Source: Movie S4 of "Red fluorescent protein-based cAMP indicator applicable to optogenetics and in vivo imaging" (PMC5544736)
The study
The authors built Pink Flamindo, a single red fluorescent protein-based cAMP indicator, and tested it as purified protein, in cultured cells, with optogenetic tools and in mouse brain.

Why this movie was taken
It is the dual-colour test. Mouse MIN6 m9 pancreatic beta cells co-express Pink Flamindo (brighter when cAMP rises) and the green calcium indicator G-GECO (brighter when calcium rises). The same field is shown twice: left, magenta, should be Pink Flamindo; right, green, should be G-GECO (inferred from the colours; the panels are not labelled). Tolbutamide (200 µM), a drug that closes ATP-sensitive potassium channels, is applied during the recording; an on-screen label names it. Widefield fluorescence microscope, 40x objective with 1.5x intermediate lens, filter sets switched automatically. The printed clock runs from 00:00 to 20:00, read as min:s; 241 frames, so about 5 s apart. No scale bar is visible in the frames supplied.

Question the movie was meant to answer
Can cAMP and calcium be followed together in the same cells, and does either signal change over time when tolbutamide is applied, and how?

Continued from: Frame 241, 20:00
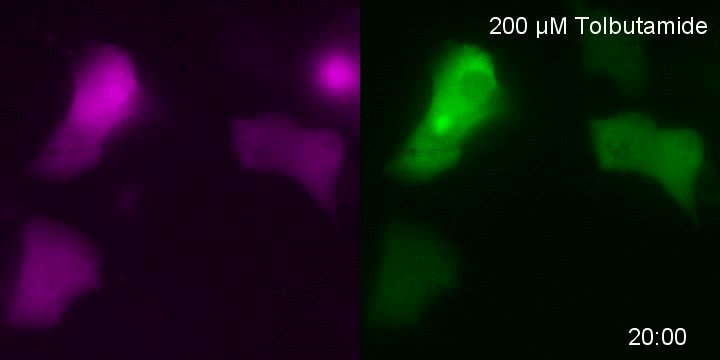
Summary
Beta cells couple membrane voltage to insulin release through calcium: closing KATP channels depolarises the membrane, and voltage-gated calcium channels open. Tolbutamide closes KATP channels directly. The cells stayed at rest until its label appeared at 02:00. By 02:10 G-GECO rose about threefold in the elongated and large lower cells and began to rise in the polygonal cell, which doubled by 02:40. Pink Flamindo rose at the same time, by 15-26% at peak in these cells and by nearly a fifth in the rounded cell without visible G-GECO. Both signals then largely declined, though Pink Flamindo stayed raised in the elongated cell. From about 04:35 the lower cell fired brief calcium spikes, many cleared within 5-10 s, while the elongated cell flickered around twice rest, with one long silence (17:45-18:55). The polygonal cell settled below its starting level, spiked once at 15:45 and rose gently after 19:10. Channel opening, repolarisation by remaining potassium currents, and pumping probably set these rhythms, though voltage was not measured. After the first minutes, individual spikes left Pink Flamindo unchanged by eye, but slow drifts of about 10-15% often ran opposite to calcium.

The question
Yes: cAMP and calcium can be followed together in the same cells, and both change after tolbutamide. Calcium rises abruptly and then recurs as irregular bouts. Pink Flamindo rises with the first calcium transient (compare 02:05, 02:20 and 02:35) and later drifts. Bleed-through does not explain the first rise, because the polygonal cell's much brighter G-GECO spike at 15:45 brought no Pink Flamindo rise. A small fluorescent patch outside the main cells stayed constant at 02:10, and the cells' time courses differed, which argues against lamp or focus. In MIN6 cells calcium entry through L-type channels activates adenylyl cyclase 8 (PMC3781085), a likely link. The rise is modest: in another movie of this study Pink Flamindo roughly doubled after forskolin followed by IBMX. Without a vehicle control or a cAMP-insensitive reporter here, a direct drug effect or a pH change is not fully excluded.

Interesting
First, after the initial joint rise, Pink Flamindo tends to climb when a cell's calcium is low and fall when it is high. The elongated cell gains about 14% during its silence, then loses it from 19:10 to 20:00; the lower cell peaks at 16:50 and drops through its 16:55 bout. In other MIN6 work cytosolic cAMP runs opposite to calcium through PDE1 (PMC7671691). I am moderately confident in the change, less in the cause, as calcium-linked acidification could mimic it. A PDE1 inhibitor and a cAMP-insensitive reporter would separate them.

Second, the polygonal cell responds modestly at first and spikes strongly only at 15:45. Residual potassium currents may have held it below threshold; store release is an alternative. The delay is certain, the cause is not. Patch-clamp with calcium imaging, or blocking L-type channels or depleting stores, would separate them.

Third, presumed nuclei lag the cytosol: the lower cell's centre is dim at apparent onsets (14:10, 15:55) and bright during decay (13:45, 17:00), and the polygonal cell's nuclear region stays bright as its spike ends (15:55). This suggests entry and removal at the plasma membrane, with delayed nuclear exchange. I am moderately confident, as cell thickness contributes. A nuclear marker and fast confocal imaging would test it.

